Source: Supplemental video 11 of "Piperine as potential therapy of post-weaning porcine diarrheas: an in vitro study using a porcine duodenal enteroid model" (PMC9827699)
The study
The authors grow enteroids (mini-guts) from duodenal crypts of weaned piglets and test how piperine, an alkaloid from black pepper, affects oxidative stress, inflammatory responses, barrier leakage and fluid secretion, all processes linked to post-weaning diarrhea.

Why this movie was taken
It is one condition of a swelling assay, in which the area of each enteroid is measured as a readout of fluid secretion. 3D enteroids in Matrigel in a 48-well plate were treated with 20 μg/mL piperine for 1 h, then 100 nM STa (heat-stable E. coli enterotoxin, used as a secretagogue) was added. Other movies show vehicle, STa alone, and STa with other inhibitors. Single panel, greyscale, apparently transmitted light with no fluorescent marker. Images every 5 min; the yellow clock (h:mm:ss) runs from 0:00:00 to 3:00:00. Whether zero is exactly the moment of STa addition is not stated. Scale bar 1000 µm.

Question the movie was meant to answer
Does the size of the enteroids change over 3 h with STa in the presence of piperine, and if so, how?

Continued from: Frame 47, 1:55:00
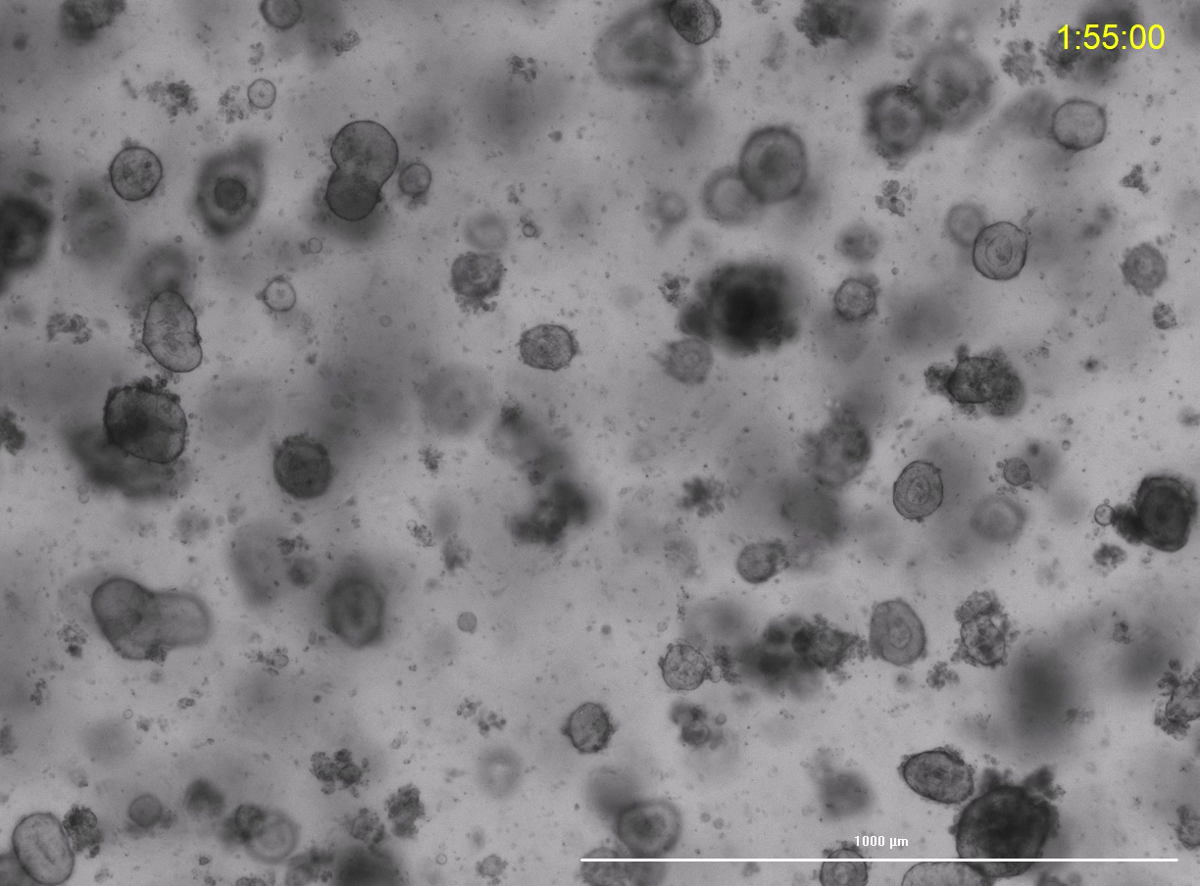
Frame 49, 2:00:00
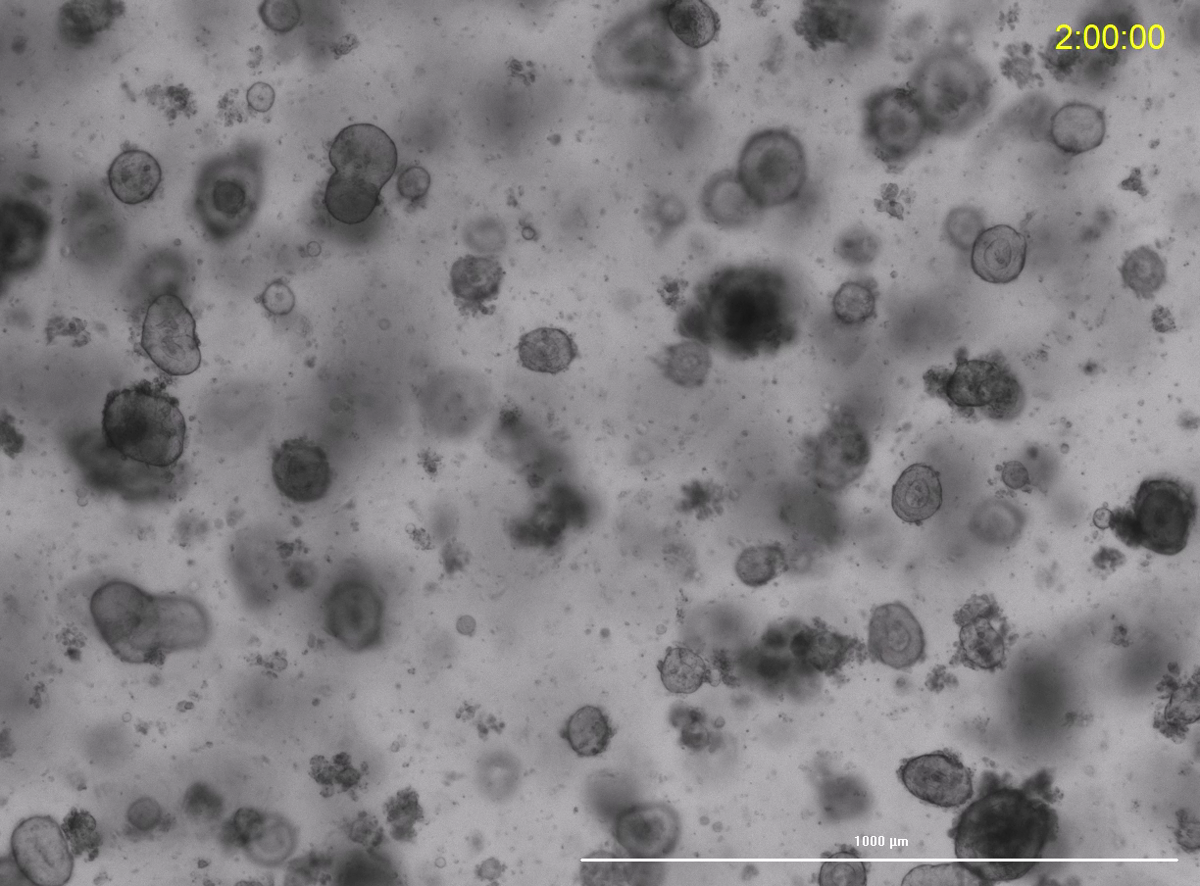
The enteroids do not measurably change between 1 h 55 min and 2 h, so their epithelium is adding very little net fluid to the lumen. The two sharpest oval cysts keep their outer axes and inner contours within edge uncertainty over this step, and the whole field moved together by only about 5 µm. The angular cyst stays near 10–11% above its early area. Walls remain intact, with no new shedding or collapse.

Faster late swelling would be expected if piperine had held back an STa response that was still active and its block then wore off. No such acceleration has appeared, so any block has probably lasted, although a brief or weak cGMP signal would also leave little to recover. In human T84 intestinal cells, piperine has been reported to inhibit CFTR and basolateral potassium channels, which help keep the cell interior negative so that chloride leaves through CFTR. Similar action here could restrain secretion even with cGMP raised, but the outlines cannot test that.

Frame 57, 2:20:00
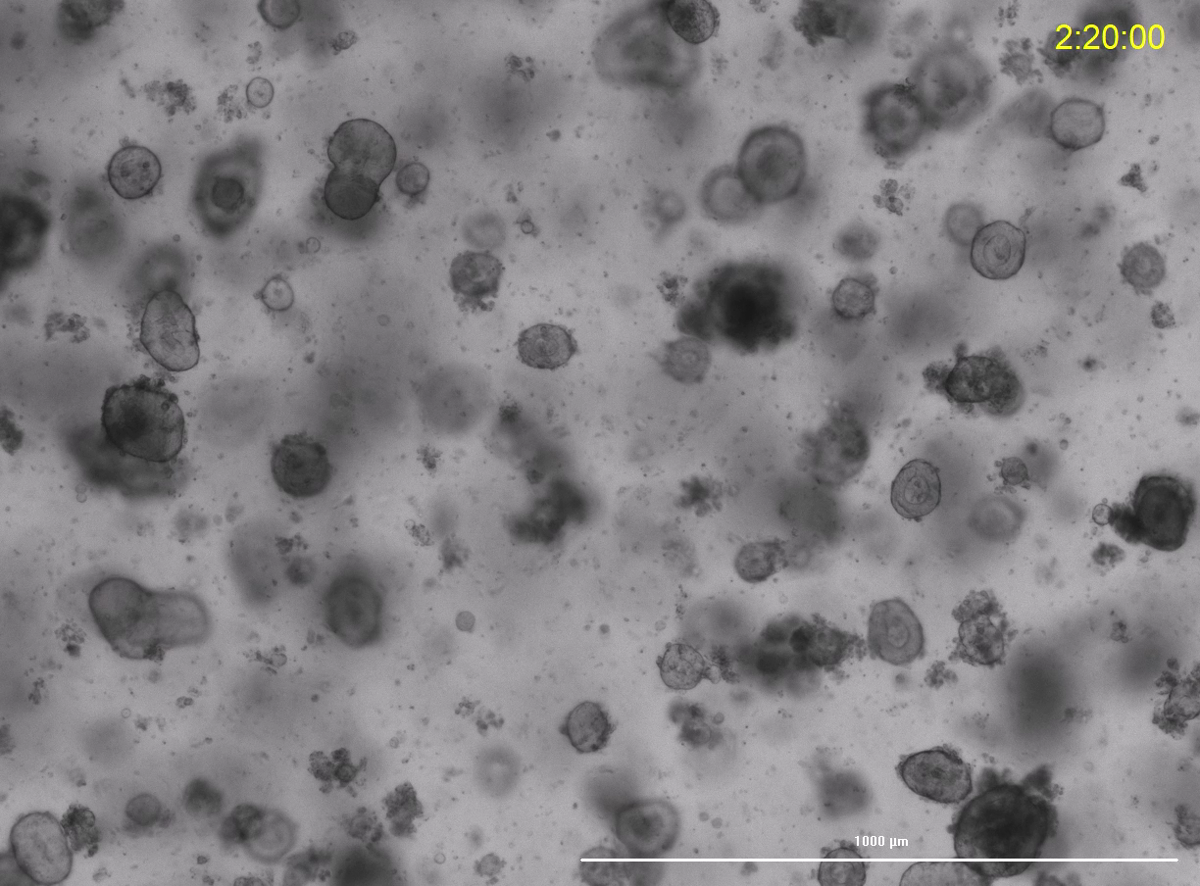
The enteroids gain very little more by 2 h 20 min, so secretion, absorption and leakage remain close to balance. The angular cyst is about 12% and the sharpest oval cyst about 10% above its early area. The median measured enteroid has gained about 4%, and one smooth round cyst is unchanged. The most responsive cyst has therefore averaged roughly 0.12 µL of net entry per cm² of wall per hour. The oval cysts keep their nested inner contours, and the whole field moved together by about 8 µm.

One small cyst, round in the first frames, now has its wall drawn toward two points where debris is attached. Its cells may be pulling on the debris or Matrigel, or the attached material may simply distort its edge.

A cell-permeable cGMP analogue would help locate any block because it bypasses guanylate cyclase C: clear swelling would point to poor STa delivery or receptor signalling, while continued weak growth would suggest limited transport or offsetting fluid loss. This movie alone cannot separate these.

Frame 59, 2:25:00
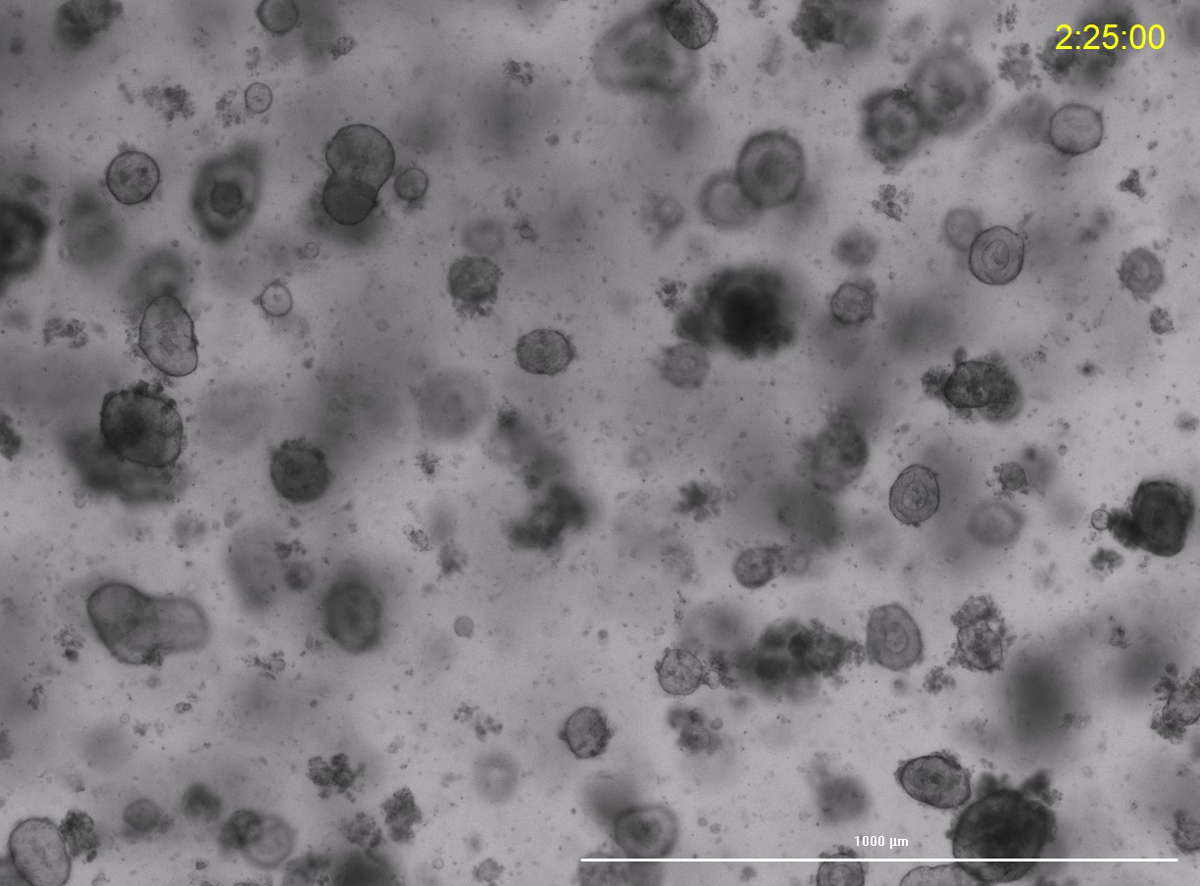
The enteroids do not measurably change over the five minutes to 2 h 25 min, so their epithelium is adding almost no net fluid in this interval. The sharpest oval cysts keep both axes within edge uncertainty, and the whole field moved together by about 10 µm. The formerly angular cyst keeps its concentric inner contours at an unchanged outer width. The illumination is briefly dimmer, so slight changes in the contrast of cyst interiors carry no biological meaning here.

The gains built up earlier persist: the angular cyst remains about 12% and the sharpest oval cyst about 10% above its early area. A sac that holds its extra volume without slipping back is not leaking much faster than it secretes. That supports an intact barrier, although slow matched losses remain possible.

Walls stay intact, with no new shedding or collapse. Piperine suppressing most secretion still fits, as do weak STa signalling and matched fluid loss.

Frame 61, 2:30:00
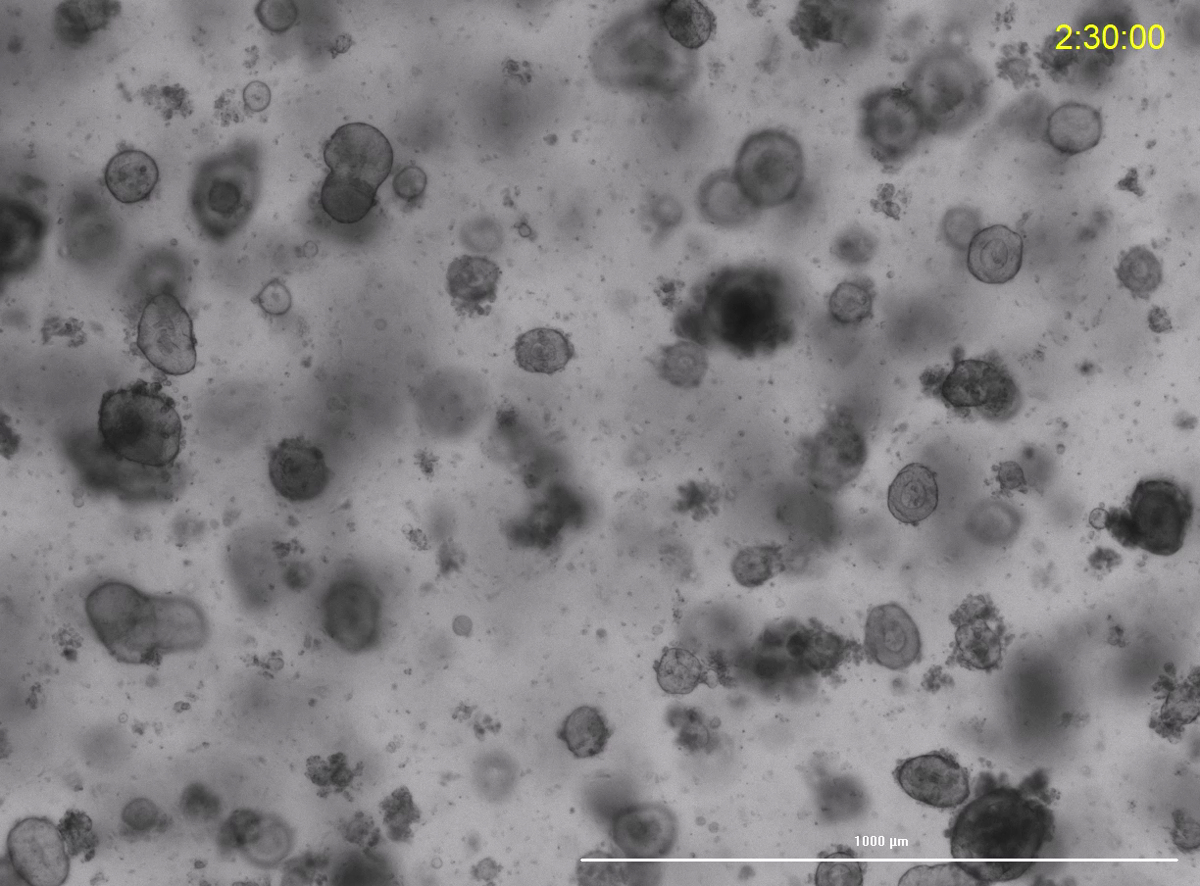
The enteroids still add very little net fluid to their lumens at 2 h 30 min. Single cysts in focus keep their diameters within edge uncertainty over these five minutes, and the whole field moved together by only about 4 µm. The most responsive cyst, about 13% above its early area, has gained nearly 3 µm in radius, an average net entry close to 0.12 µL per cm² of wall per hour. The median measured enteroid has gained about 5%.

One debris-fringed oval cyst shows a rounded inner contour, perhaps its lumen or material inside it. The illumination recovers from its brief dip in this frame and neighbouring cysts look clearer too, so a lumen need not have opened within five minutes.

Intact walls do not prove that these enteroids can secrete strongly. Adding forskolin without piperine would test their ability to swell, and adding it with piperine would test whether piperine also restrains cAMP-driven secretion.

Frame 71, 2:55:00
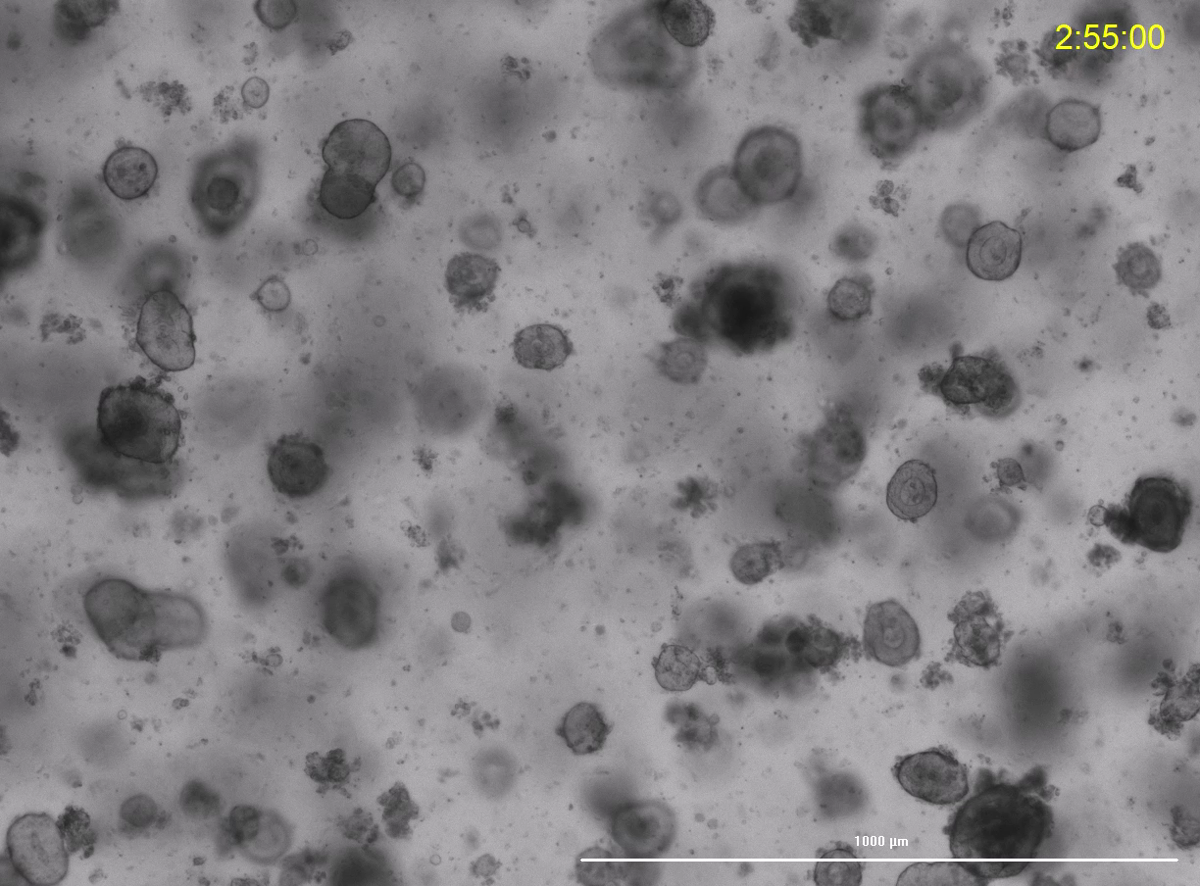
The enteroids have nearly stopped changing by 2 h 55 min, so net fluid movement across their epithelium is close to zero. Over the last 25 minutes single cysts in focus keep both axes within edge uncertainty as the whole field moves together by about 6 µm. The angular cyst stays about 13% and the sharpest oval cyst about 11% above its early area, and the median measured enteroid is up about 5%. The most responsive cyst has averaged about 0.1 µL of net entry per cm² of wall per hour, with most of that gain made before two hours.

The inner contours are slightly fainter while both outlines hold, which suggests a small optical change rather than closing lumens.

Over almost three hours, then, these enteroids enlarge only slightly and unequally, with no gross collapse. A plateau could mean that secretion has faded or that absorption and wall tension now match it. Piperine preventing most STa-driven secretion would produce this, but that conclusion needs clearly greater swelling with STa alone.

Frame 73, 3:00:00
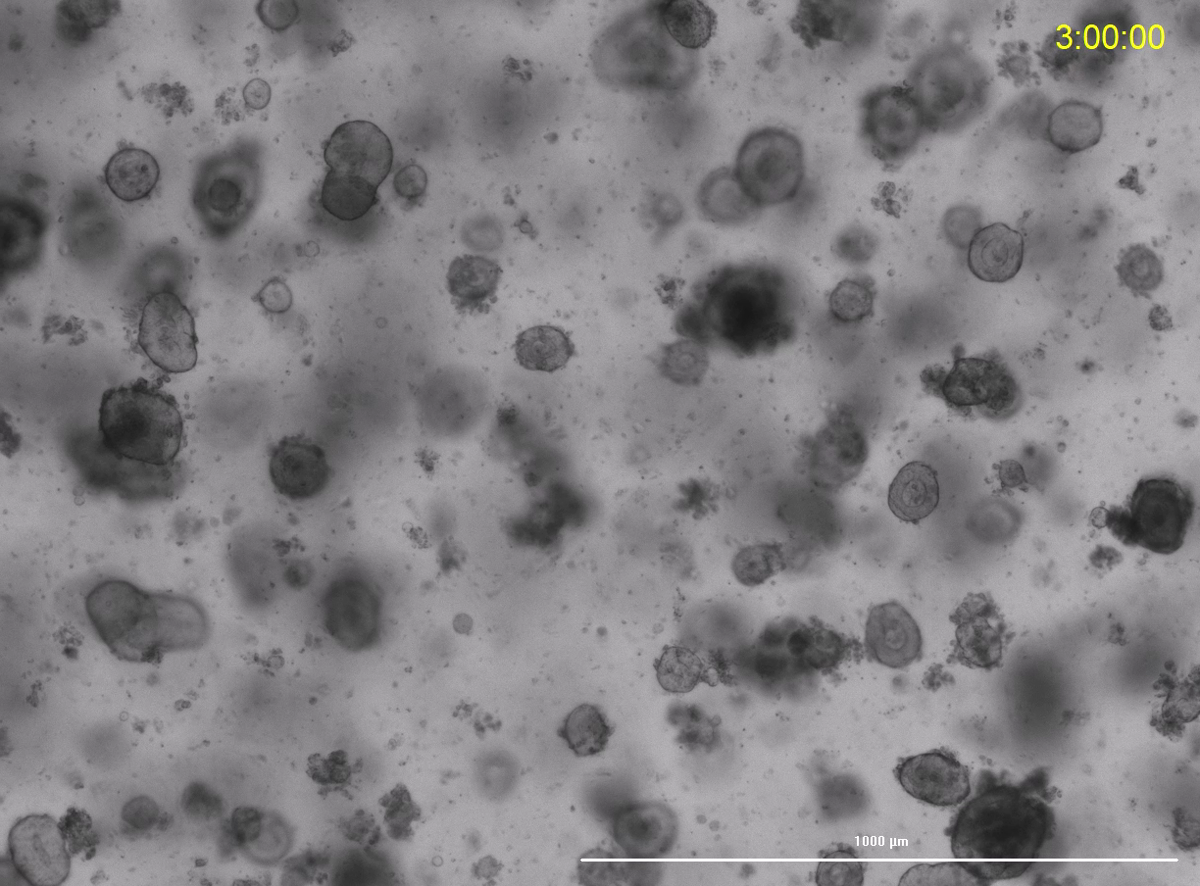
The enteroids end the three hours with only slight enlargement, so their epithelium has added a little net fluid to some lumens and almost none to others. Over these last five minutes, single cysts in focus keep both axes within edge uncertainty as the whole field moves together by about 5 µm.

In the assay's own measure, the formerly angular cyst has gained about 13–15% in area, the sharpest oval cyst about 11% and the smallest clear cyst about 10%. The median of a dozen measured enteroids is near 5%, and one smooth round cyst has not grown. Fluid entry explains growth together with rounding and new inner contours, but cell growth or a change in wall shape could contribute. Strong, sustained secretion is excluded unless fluid left as fast as it entered.

The movie's answer is nearly stable size with no gross collapse. This fits piperine preventing most STa-driven secretion, but greater STa-alone swelling must show there was a response to prevent. The vehicle must show how much enteroids grow unaided, and outlines cannot identify piperine's target.

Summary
Each enteroid is a sealed duodenal epithelial sac. STa should raise cGMP through guanylate cyclase C, open CFTR, restrain NHE3, and so draw salt and water into the lumen. With no outlet, net secretion should enlarge the sac. At 0:00:00 smooth cysts sit among denser, debris-fringed enteroids. Outlines stay flat for about 35 minutes, but from 0:15:00 the plug in one oval cyst fades, and inner contours appear in two oval cysts and an angular one by about 1:00:00.

From 0:50:00 a few cysts enlarge slowly. The angular cyst, nearly hexagonal at 0:35:00, rounds up by 1:20:00 and ends about 6 µm wider, 13–15% larger in area. The sharpest oval cyst gains about 11%. The median of twelve measured enteroids is only about 5%, one round cyst does not grow, and most change comes before 2:00:00. The notched enteroid's indentation becomes shallower. Nothing bursts or collapses.

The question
Enteroid size changes little over 3 h with STa and piperine. In the vehicle movie, five measurable cysts gain roughly 5–13% in area, so the small growth here is no greater than growth without toxin. In the STa-alone movie, nine cysts range from no growth to 50% larger, with a median of about 22%, and several open wide lumens. These few cysts from one field per condition support piperine suppressing most STa-driven swelling, but they are not a statistical test. A caution is that the movie with STa and CFTRinh-172 also swells clearly, several cysts gaining 40% or more. Fields may respond unequally, the CFTR block may be incomplete, or another transport route may contribute. Pig duodenal enteroids elsewhere swell with guanylin and E. coli enterotoxins [PMC8235647]. Size cannot show whether piperine acts on STa signalling, CFTR, potassium channels or other transport.

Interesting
1. Small lumens may still open under piperine. Inner contours appear in a few cysts between 0:25:00 and 1:00:00 and persist. With STa alone, lumens open at a similar time but widen much more, while the vehicle cysts examined keep their dense cores. Piperine may therefore leave a weak STa response. Overall sharpness barely changes after 0:35:00, so refocusing is not the leading explanation, but local tilt is possible. My confidence is moderate. Confocal imaging of actin, nuclei and mucin would identify the contours, and z-stacks would measure luminal volume.

2. Enteroids respond unequally. The angular and oval cysts grow while a smooth round neighbour does not. They may differ in cell maturity, CFTR or guanylate cyclase C expression, wall stiffness or leakage. Staining the same enteroids after imaging, with a luminal tracer for leakage, would separate these. I am confident of the difference, not its cause.

3. One small cyst, about 50 µm across, is nearly round at 0:00:00 but has pointed sides by 2:20:00 and at the end. Cells might be extending into, or pulling on, Matrigel, though attached debris could produce the points. My confidence is low. Live actin imaging with beads in the gel would test for traction.

